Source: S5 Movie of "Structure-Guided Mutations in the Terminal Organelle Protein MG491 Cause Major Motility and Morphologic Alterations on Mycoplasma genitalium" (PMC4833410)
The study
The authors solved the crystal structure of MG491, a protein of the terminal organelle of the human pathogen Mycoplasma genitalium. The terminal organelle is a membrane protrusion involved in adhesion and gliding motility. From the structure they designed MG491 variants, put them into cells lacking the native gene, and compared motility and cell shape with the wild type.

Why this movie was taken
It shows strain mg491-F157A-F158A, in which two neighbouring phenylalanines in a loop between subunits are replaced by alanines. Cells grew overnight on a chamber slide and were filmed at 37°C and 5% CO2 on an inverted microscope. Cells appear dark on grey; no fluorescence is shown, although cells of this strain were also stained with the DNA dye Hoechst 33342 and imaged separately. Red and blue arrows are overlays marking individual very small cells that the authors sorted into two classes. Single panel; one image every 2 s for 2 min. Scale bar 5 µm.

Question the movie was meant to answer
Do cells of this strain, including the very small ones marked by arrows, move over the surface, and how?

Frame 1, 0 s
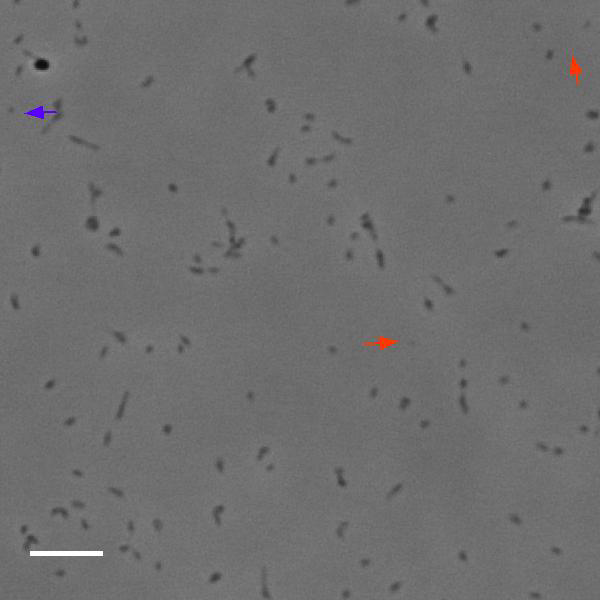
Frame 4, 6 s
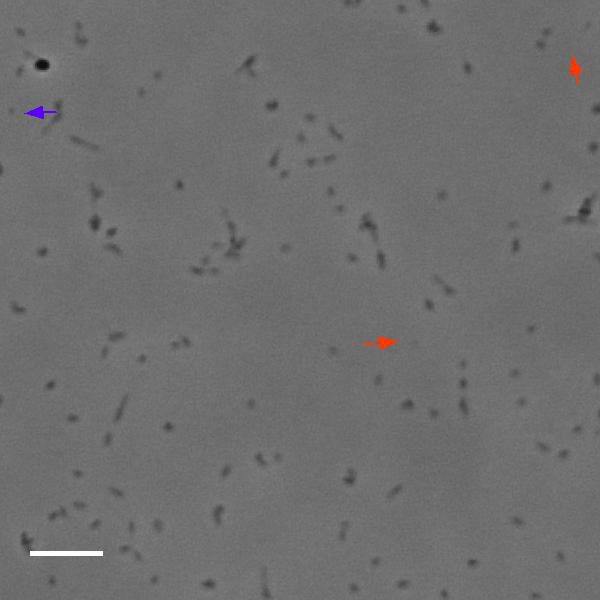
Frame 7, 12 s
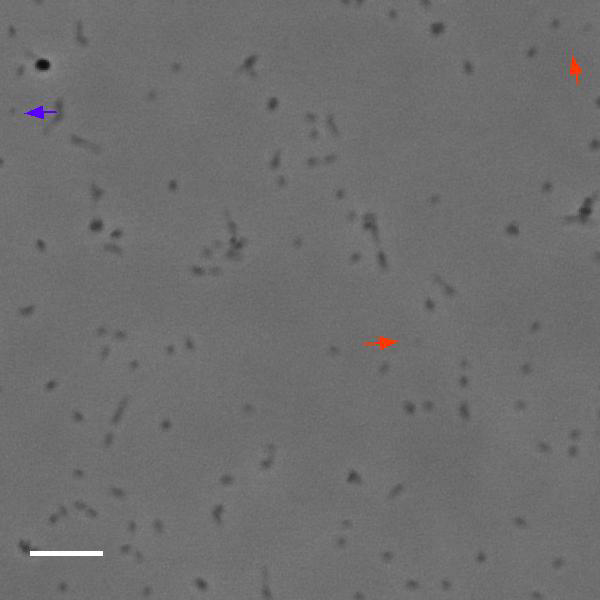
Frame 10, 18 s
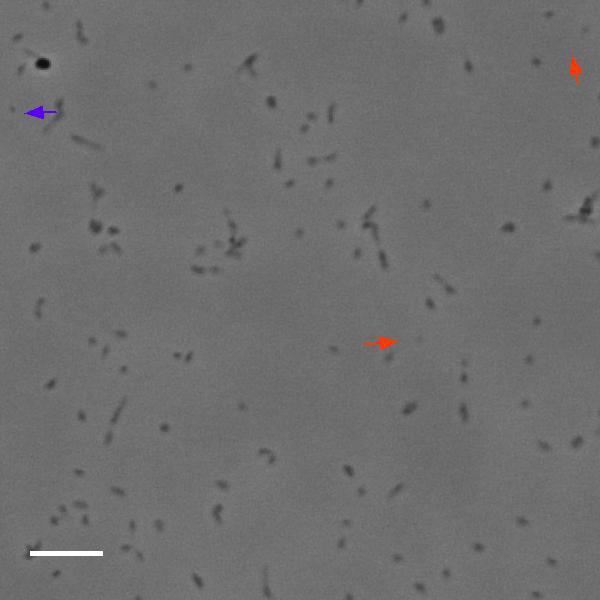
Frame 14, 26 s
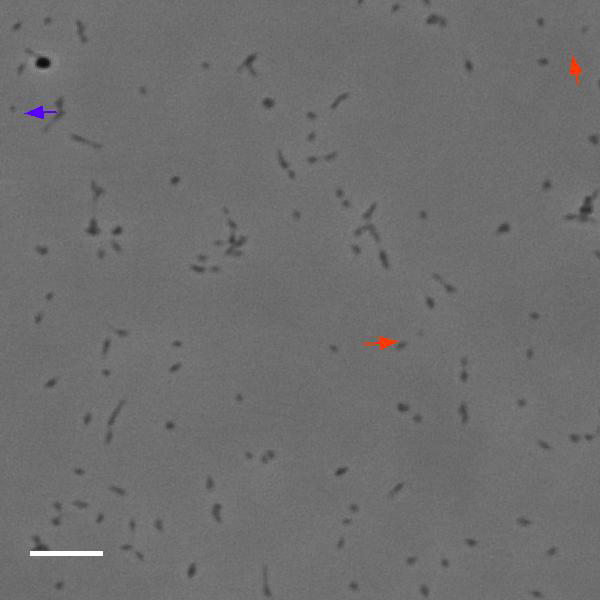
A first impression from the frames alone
A rod completes one wide closed circle about 4 µm across, at ordinary cell speed, and returns to the chain it started beside. The notes report this rod only as separate events (tilting, creeping, swinging parallel to a neighbour, joining a chain). Followed through the contact sheets, it appears to make one continuous loop. It moves up from beside the chain (0-20 s), across the top (24-50 s), down the far side (60-84 s) and back to the chain (92-116 s). Its long axis turns with the path. My rough reading is a loop 3.5-4 µm wide and a path of about 11 µm in about 110 s, or about 0.1 µm/s. That matches the typical short-cell speed but on a circle about four times wider than their 0.9 µm loops, and it looks clockwise, against the majority. Inference: motor speed may not depend on body length, while turning radius may rise with length, as if a fixed bend at the leading end were spread along a longer body. Circle size would then report cell geometry, and elongated mutants would explore more surface without a faster motor.

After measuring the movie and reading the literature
A long mycoplasma glides a wide near-circle
One unusually long bacterium glides at normal speed almost all the way round a circle 4 µm wide with its rear following its front, but only 2 of 23 long cells made such wide arcs, and length is at best a modest guide to how tightly a cell turns.

Mycoplasma genitalium glides with a narrow tip, the terminal organelle, in front. In this movie of the F157A-F158A strain most motile cells are short and turn in small loops. The first reader saw one long thin cell travel a much wider circle and proposed that longer bodies turn more widely while the motor keeps its speed.

The loop is real, in one cell. After drift correction it is a single object of constant area through frames 1-57. Its centre follows a circle 4.0 µm across, sweeps 328° clockwise without a backward step, and covers about 11.5 µm at 0.104 µm/s. It does not quite close: it meets the chain 1.1 µm from its start and slows. The strain mean in the paper is 0.100 µm/s. Typical turning cells here have a radius of 0.57 µm. The rear of the cell stays within about 0.1 µm of the earlier track of its front, slightly to the inside.

The general idea holds only in part. I measured 308 consistently turning cells in six movies. Radius is not significantly related to length in this strain (rho 0.03; 0.18 with speed held, n=43). Against my first reading, a moderate trend appears in wild type (0.39; 0.47 with speed held, n=92), in the complemented strain with speed held (0.41, n=78) and in the pool (0.34). But wide arcs are made by 2 of 23 long cells and 15 of 285 shorter ones, so length explains little. Speed is not clearly independent of length: pooled rho is -0.42, and 3 of 23 long cells against 93 of 285 shorter ones reach 0.10 µm/s. Among fast cells of wild type that trend disappears, so slow, possibly dividing, long cells may cause it.

A fixed bend spread along the body is not supported. The rod's radius changed from 1.5 to 2.1 µm, and its bow flattened and slightly reversed with its path at the chain. In 24 long cells the bow matches the direction of turning (rho 0.73) but not its tightness (0.26, p=0.23).

Inference: the front steers, the body trails, and this cell happened to be steered weakly. No tip marker exists here, so the cause is untested. A 2008 paper links gliding behaviour to terminal-organelle curvature, but I saw only its title. The passages, Figs 7 and 8 and Table 3 of the source paper do not report turning radius; S7 Fig was not available. My loopL2 speeds exceed the paper's, so comparisons between strains are not safe.

Verdict: one clear example of ordinary curved gliding, with a weak length effect possible and the proposed rule not established.

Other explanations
(1) Radius rises with length because a fixed bend is spread over a longer body: about 20%. For: the moderate trend above in wild type, complemented and pooled cells, stronger at matched speed. Against: no significant trend in this strain; two other cells of about 1.4 µm in this movie have radii 0.44 and 0.71 µm; the rod's radius changes 1.5 to 2.1 µm and its bow reverses at the chain. A length trend without a fixed bend remains possible. (2) Speed independent of length: about 20%. Against: rho -0.30 (this strain), -0.28 (G37), -0.43 (complemented), -0.51 (loopL2), pooled -0.42; 3 of 23 long cells against 93 of 285 shorter ones reach 0.10 µm/s. For: among cells faster than 0.07 µm/s the trend is not significant in G37 (-0.10) or complemented (-0.17), so it may come from slow, perhaps dividing, long cells. (3) Identity switch, splice or drift: under 2%. (4) Effect of the F157A-F158A mutation: about 5%; wide arcs occur in wild type, 3 of 92 cells.

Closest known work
Nearest opened: PMC8191905 (passages): in M. pneumoniae gliding speed rises with the length of the core protein HMW2 of the attachment organelle. Same: a length compared with gliding speed. Differs: organelle design across mutants, straight-moving cells only, no turning radius. PMC4923136 (passages): review; ~30° bend in the organelle plates; no path radius in the passages. Nearest by subject but not readable here: Burgos, Pich, Querol, Pinol 2008, 'Deletion of the Mycoplasma genitalium MG_217 gene modifies cell gliding behaviour by altering terminal organelle curvature', title seen in reference lists only. Same: gliding behaviour tied to bend of the leading end. Differs by title: tip curvature, not body length. PMC2759538, PMC8475190, PMC7280502 (passages) and PMC11984735 (no match): nothing on radius. What is left as new: one tracked long cell whose rear retraces its front on a wide near-circle, and weak length trends.

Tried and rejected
Path divided by total heading change as radius: biased by heading noise, replaced by windowed circle fits. Length against speed within the rod (rho -0.55): speed also covaries with image sharpness (-0.50), so not claimed. Front-back mass asymmetry to identify the tip: -0.04 to 0.04, uninformative. My first claim that length and radius are simply unrelated: narrowed, because partial correlations on speed came out positive.

